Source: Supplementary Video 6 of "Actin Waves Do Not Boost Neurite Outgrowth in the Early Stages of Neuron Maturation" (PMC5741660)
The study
The authors use long-term live imaging and super-resolution microscopy of cultured rat hippocampal neurons to ask what actin waves do and what controls them. Actin waves are growth cone-like, actin-rich structures that emerge at the base of a neurite and travel towards its tip, where the growth cone sits.

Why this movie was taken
It is part of the tests of myosin II, which blebbistatin inhibits. A neuron from postnatal rat, 1-2 days in culture, expresses mCherry-LifeAct, which labels F-actin (shown in grey; brighter means more label). Single panel, epifluorescence. Blebbistatin (20 µM) is added during imaging; the first usable frame already carries the addition label and a "Stage repositioning" note, so little or no untreated period may be visible. Images were collected every 10 s, though the file may show fewer; the printed clock runs from 01:19:20 to 02:59:20 (h:min:s). Scale bar 20 µm.

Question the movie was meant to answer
Does inhibiting myosin II affect the shape and behaviour of actin waves and of the growth cone, and if so, how?

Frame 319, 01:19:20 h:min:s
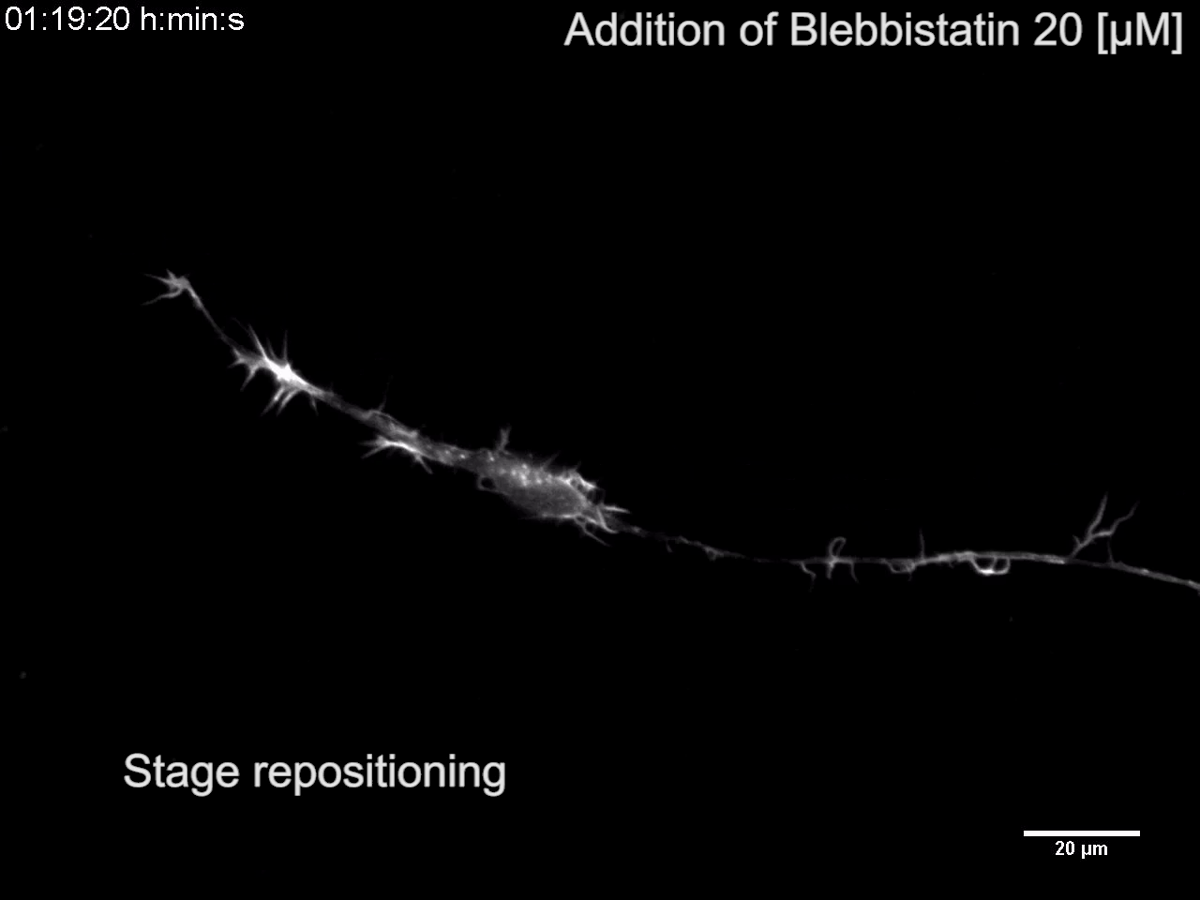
This young hippocampal neuron is about 12 min into blebbistatin, after more than an hour untreated, and its growth cone is already losing its compact form. It has a shorter neurite, whose tip is in view, and a long, thin one that leaves the field. In growth cones, myosin II drives rearward actin flow and helps sever actin bundles for recycling (PMC3994028). Blebbistatin blocks its ATPase cycle, so the test is which features need contractility and which need only polymerisation. Actin waves resemble growth cones and probably advance because polymerisation is biased toward the neurite tip.

Before the drug label appears at 01:06:50, the shorter neurite carries a dense, club-like growth cone and launches compact, paw-shaped waves, about one every 12-24 min, which travel at roughly 2 µm/min. Its tip draws back 5-12 µm as a wave nears, then regrows after wave and cone fuse, with little net gain. The long process launches waves too; one travels over 80 µm. Since the drug, the tip has crept out about 10 µm without drawing back, while the cone stretched, hooked and shrank to a small fan with a few filopodia, as weaker rearward pull could cause.

The F-actin-dense swelling with stiff filopodia about 25 µm behind the cone is a true actin wave: it left the proximal shaft around drug addition and has advanced some 20 µm. I count waves from this one. A smaller fan nearer the soma may be another, just emerging. The long process carries curled and looped protrusions, but some curled before the drug, so curling alone is no sign of inhibition.

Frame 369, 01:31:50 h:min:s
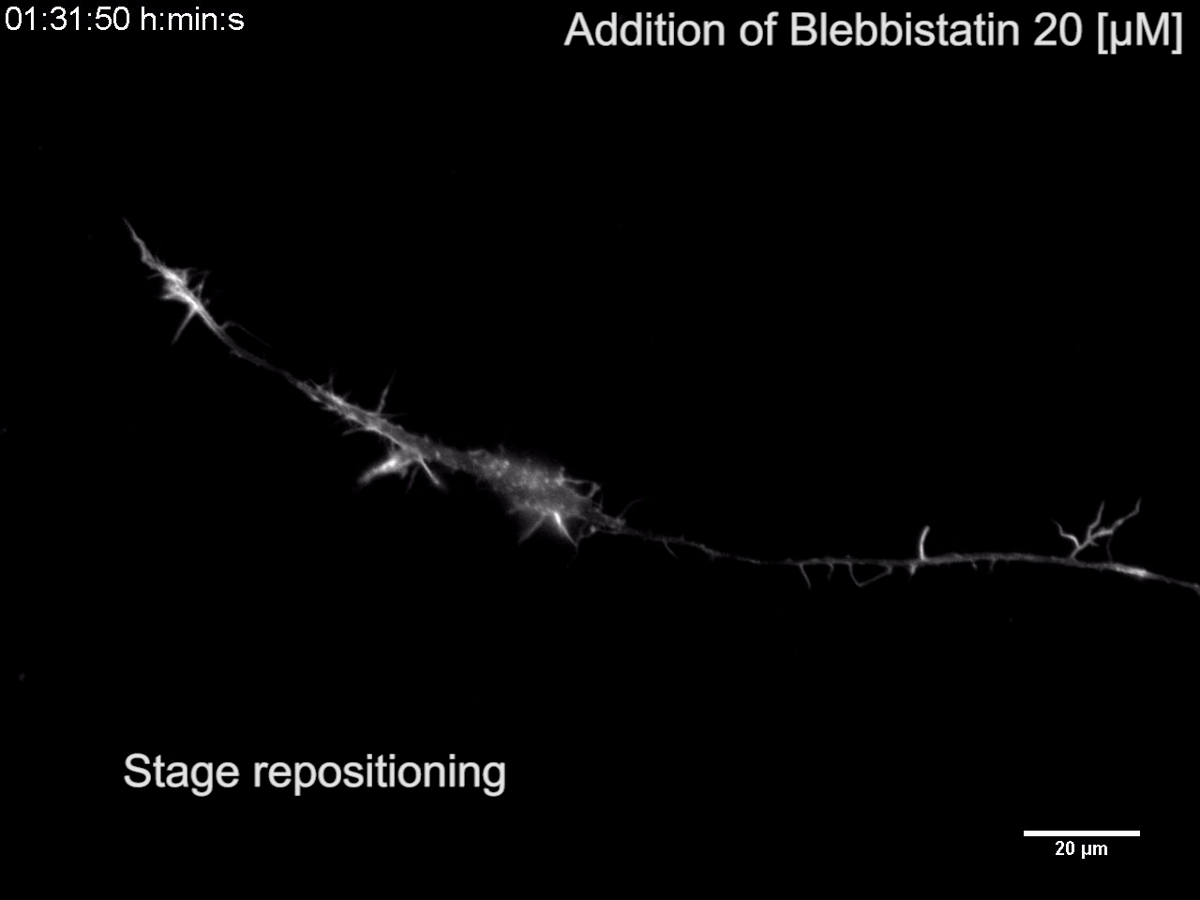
The dense swelling keeps travelling as an actin wave: it moves about 22 µm toward the neurite tip in 12.5 min, roughly 1.8 µm/min, close to the 2 µm/min of waves before the drug, and keeps its filopodia. Wave propagation therefore continues up to 25 min after blebbistatin addition, which fits an advance driven by biased polymerisation, though myosin II may not be fully inhibited. The wave's dense core fluctuates between about 7 and 14 µm without lasting lengthening, but it carries roughly a fifth less F-actin at the end and its outline is more open and ragged than the paw-like waves before the drug. Reduced contractility may gather less actin, but dispersal during travel could look the same.

The growth cone creeps forward while the wave gains on it, then loses its small fan and ends in a slender, tapering extension about 15 µm ahead of the wave. Weaker rearward pull could favour such extension, as could material arriving with the wave.

The fan near the soma shrinks without travelling, so it was not the start of a wave as I suggested. A new actin-rich fan then grows there, its F-actin spreading distally along the shaft, probably as a second wave. Wave initiation thus also seems to persist.

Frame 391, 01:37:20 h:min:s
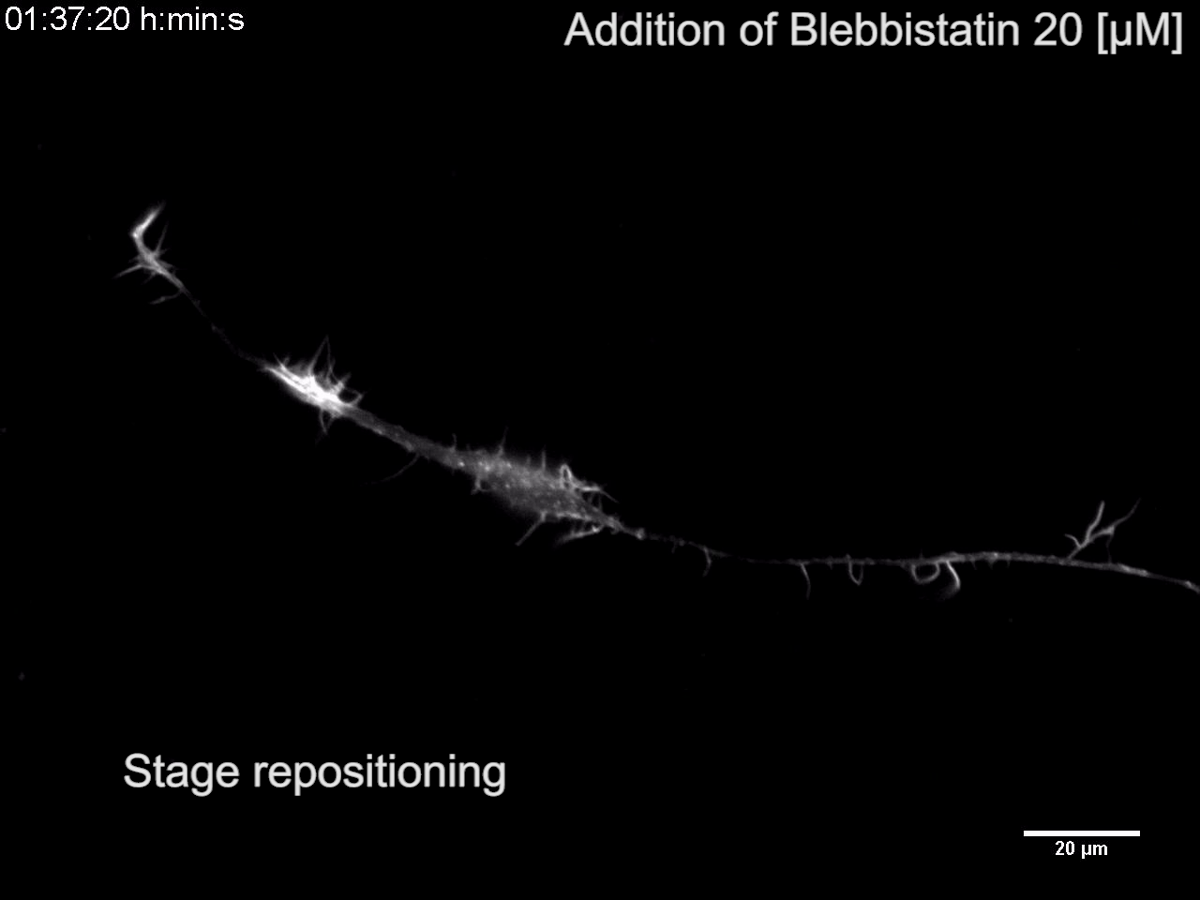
The proximal F-actin fan is now a clear second actin wave: its sideways part folds back against the shaft within the first minute or two, and the remaining F-actin gathers into a dense, spiky body whose front moves about 7 µm toward the tip in 5.5 min (roughly 1.3 µm/min). Wave formation and travel therefore continue well after drug addition. The compaction shows that actin can still be gathered 30 min into the drug: either this needs little myosin II, perhaps because crosslinkers do it, or inhibition is incomplete.

The first wave advances at a similar pace and has almost merged with the growth cone. The tip gains no net ground but turns sharply into a hooked, F-actin-rich end, so the wave's arrival has not yet produced outgrowth. On the long process, a straight protrusion gives way to curled, looped ones. Weaker myosin tension could let bundles buckle, although some protrusions there curled before the drug too.

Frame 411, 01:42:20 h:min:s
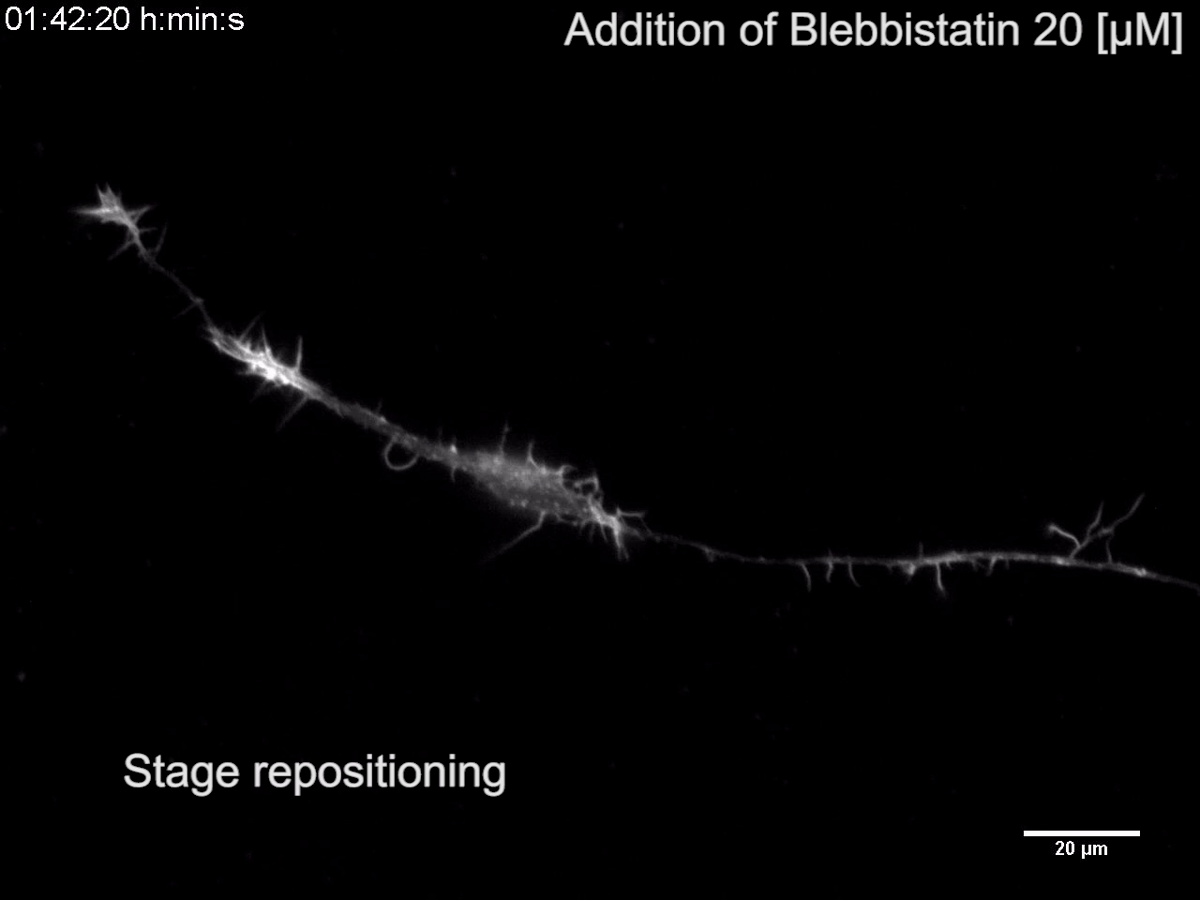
The first wave's arrival is now followed by outgrowth: the growth cone folds its hooked end back on itself within about 90 s, reopens as a small filopodia-rich fan and advances roughly 8 µm. Actin and membrane delivered by the wave probably support this, but weaker rearward pull under blebbistatin could also contribute. Before the drug, the tip regrew only slowly after a wave fused with it, and largely made up ground it had first lost.

The second wave keeps travelling, its front moving about 11 µm in 5 min (roughly 2 µm/min), so propagation has not slowed. Its F-actin alternates between a dense core and splayed bundles, ending looser and dimmer. Because it recompacts in between, this looks more like ongoing remodelling than a lasting loss of cohesion.

Behind the wave, a thin shaft protrusion curls into a closed loop, as if a bundle kept growing or buckled. On the long process, however, loops collapse and straighter protrusions replace them, so curling is not a uniform drug response. Filopodia also gather where that process leaves the soma, possibly a new wave starting there. None has left that base since the drug took hold, whereas several did before it.

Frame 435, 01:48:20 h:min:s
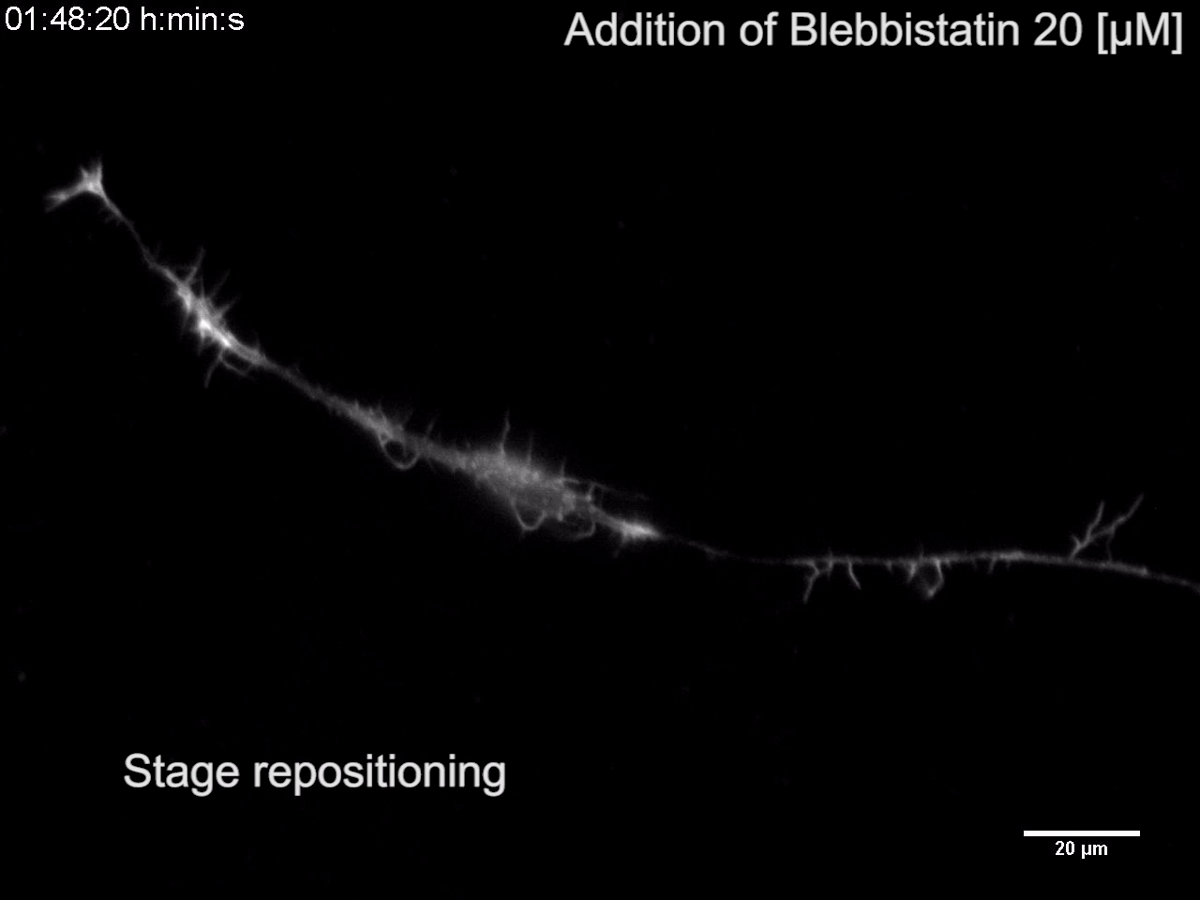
The second wave keeps its pace, its F-actin-rich body moving about 13 µm toward the tip in 6 min (roughly 2 µm/min) and gaining on the growth cone. Its filopodia splay and regroup around a persistent dense core, so travel and cohesion still show no obvious loss. Protrusions left behind it lengthen, curl and largely disappear, probably through disassembly or resorption at the wave's rear.

Ahead of the wave, the growth cone condenses its fan into a compact, F-actin-rich apex, then splits into two short arms while advancing only about 6 µm. Weakened contractile coupling between actin bundles could favour such forking, but normal exploration could too.

Filopodia where the long process leaves the soma collapse into a dense wedge that edges several micrometres outward, strengthening the case for a new wave there. F-actin also builds up on the opposite proximal shaft, perhaps another start.

The shaft loop opens, straightens and loops again, while new loops form under the soma and on the long process; curling is therefore recurrent and reversible, consistent with low tension but not proof of it.

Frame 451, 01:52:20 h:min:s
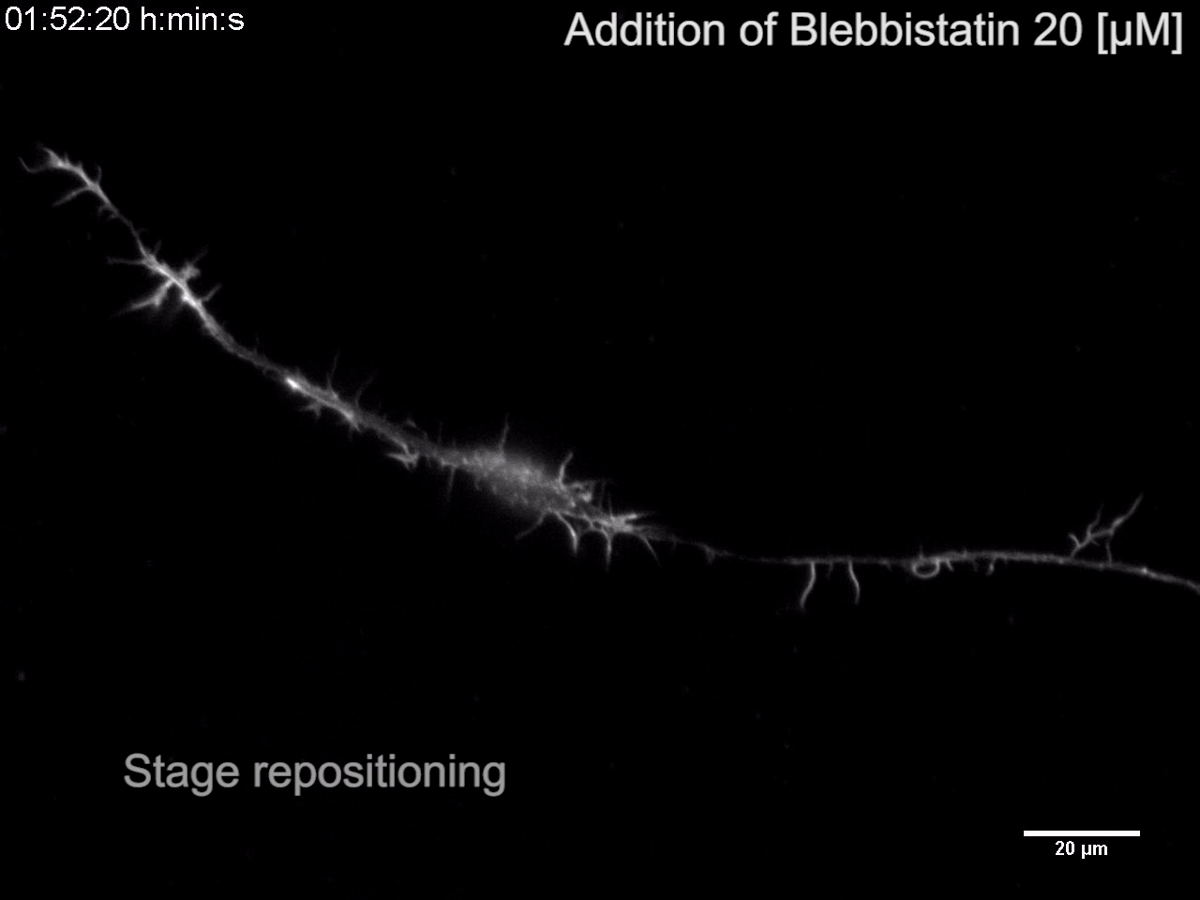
A third actin wave now leaves the soma along the shorter neurite: F-actin that had built up on the proximal shaft spreads tipward, its leading edge moving roughly 10-15 µm in 4 min, and gathers into a filopodia-bearing body with a dense spot at its front. Blebbistatin has therefore not stopped the neuron from starting waves.

The second wave keeps travelling, its core moving about 7 µm (just under 2 µm/min), but its broad, spiky body narrows and throws out side arms, becoming almost cross-shaped. Weaker actomyosin gathering could favour this splaying, though sharper focus late in the interval exaggerates it.

The growth cone replaces its fork with a slender, filopodia-studded extension before this wave arrives, so wave delivery is not required for each reshaping.

At the base of the long process, the dense wedge thins outward and fades, then a filopodial fan forms near the soma; this weakens my case for a travelling wave there. Loops at the shaft and soma open into straighter protrusions.

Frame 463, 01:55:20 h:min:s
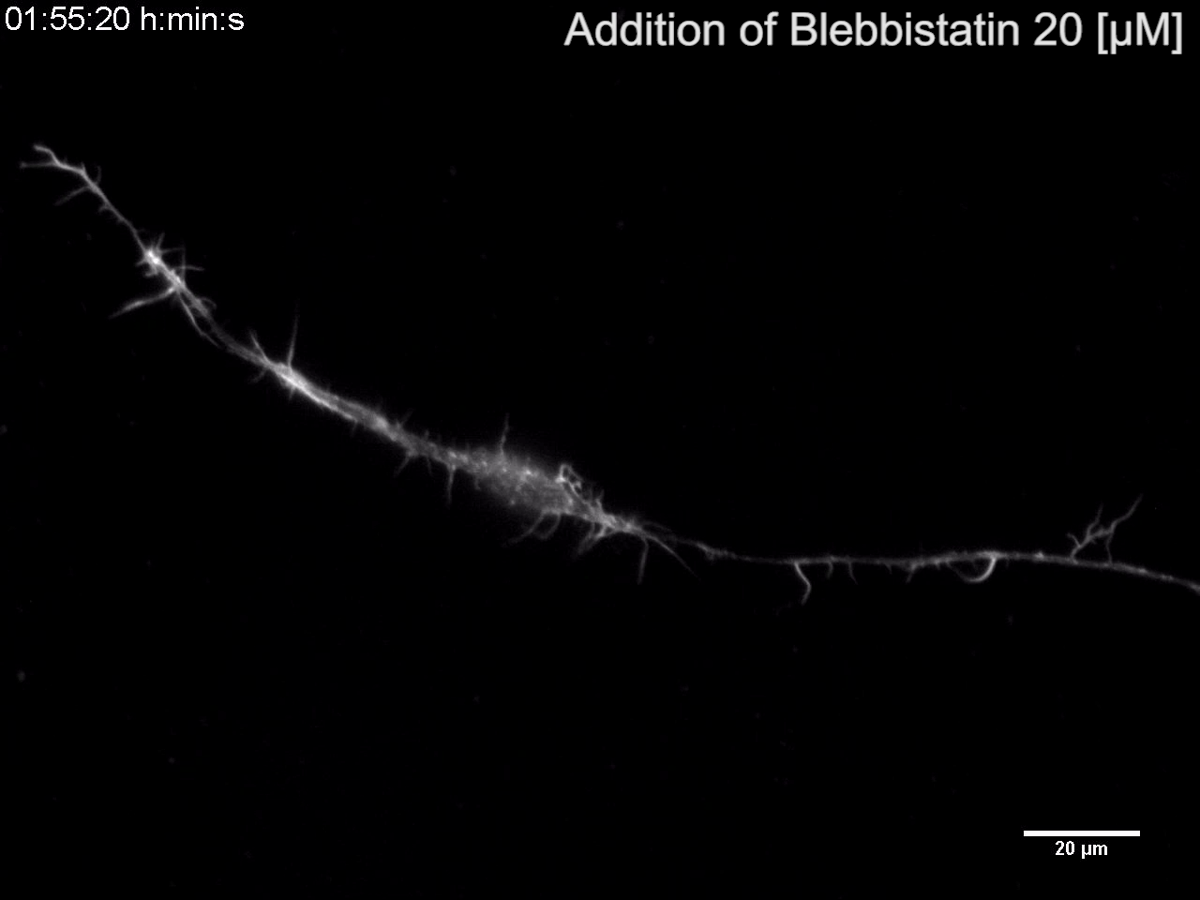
The neuron's third actin wave keeps remodelling but makes little headway. Its dense front spot disperses within 30 s, F-actin regathers into a spiky fan slightly nearer the soma, then spreads tipward again and ends as long bundles running along the shaft. Its front gains only about 5 µm in 3 min, so advance looks intermittent, as if protrusion and disassembly briefly balance.

The second wave concentrates F-actin at its front, shifting its dense core about 6 µm, but its outer edge hardly moves while one side arm lengthens. Core movement alone therefore overstates its progress. Splayed arms alongside a compact core still fit weakened, but not abolished, gathering.

Ahead of it, the growth cone loses filopodia and thins to a bare two-pronged tip without advancing, so reduced myosin activity is not enough for steady outgrowth.

On the long process, a small loop is lost and a larger curved protrusion grows nearby, while a new loop forms at the soma. At that process's base, filopodia gather and splay again without a wave departing.

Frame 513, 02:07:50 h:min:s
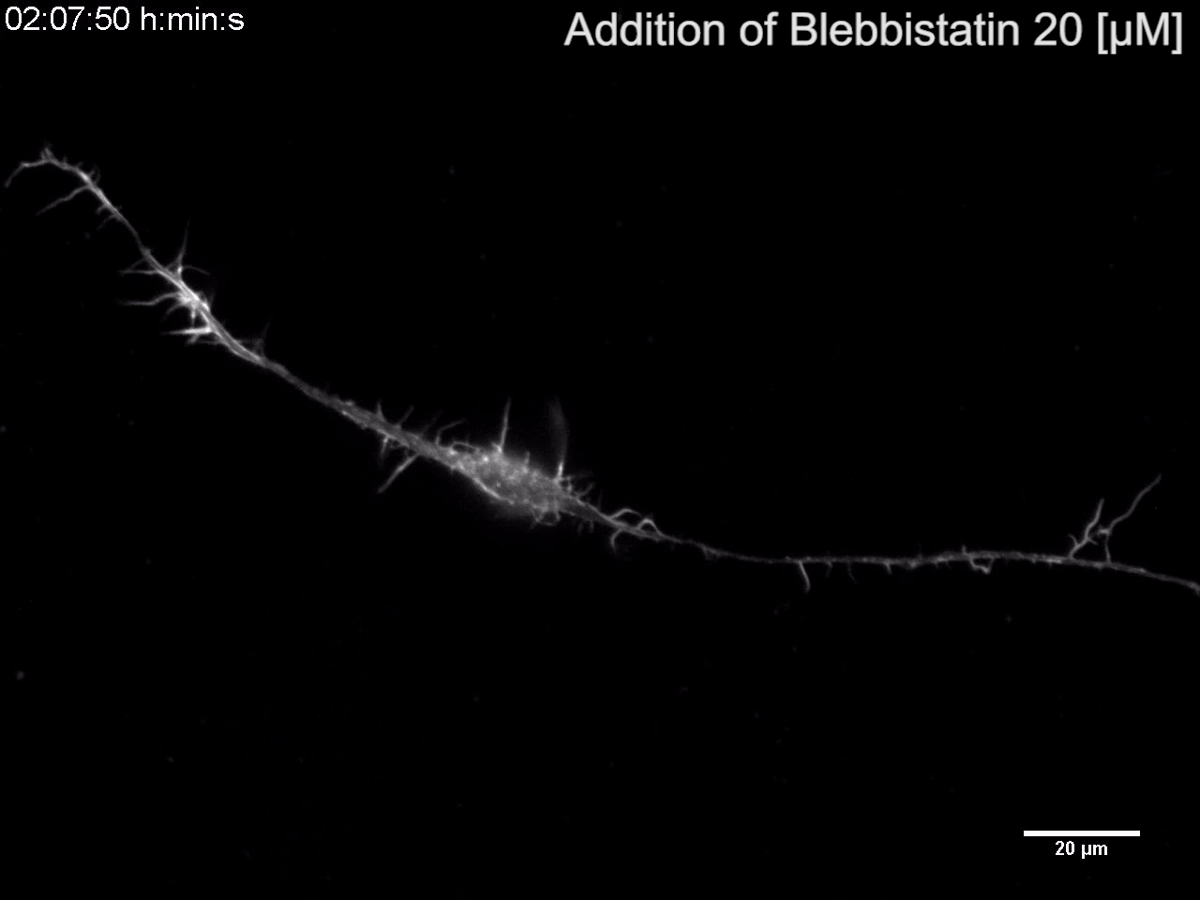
The third actin wave resumes steady travel after a pause, so its earlier stall was temporary. For the first 6 min its front stretches tipward while its dense core, split for a time into two foci, barely moves. The core then advances about 15 µm in 6 min (roughly 2.5 µm/min), trailing long F-actin bundles, and ends as a splayed cluster of stiff filopodia. About an hour after blebbistatin was added, bursts this fast, no slower than the average pace of waves before the drug, suggest that wave advance needs little myosin II activity, though inhibition may be partial.

The second wave reaches the distal neurite, but its dense core draws out along the shaft and disperses, probably feeding or merging with the growth cone. The cone regrows filopodia and a curved tip yet gains only a few micrometres. Its F-actin, relative to the soma, is now about a sixth of what it was before the drug. Before the drug, arriving waves rebuilt a dense, club-like cone; this one does not, so myosin II probably helps gather delivered actin at the tip.

At the long process's base, F-actin compacts, shifts outward slightly, then opens into loops without launching a wave, although bodies that paused there before the drug could go on to travel. The distal forked protrusion lengthens about 5 µm while the large loop nearby shrinks, so protrusions still respond individually.

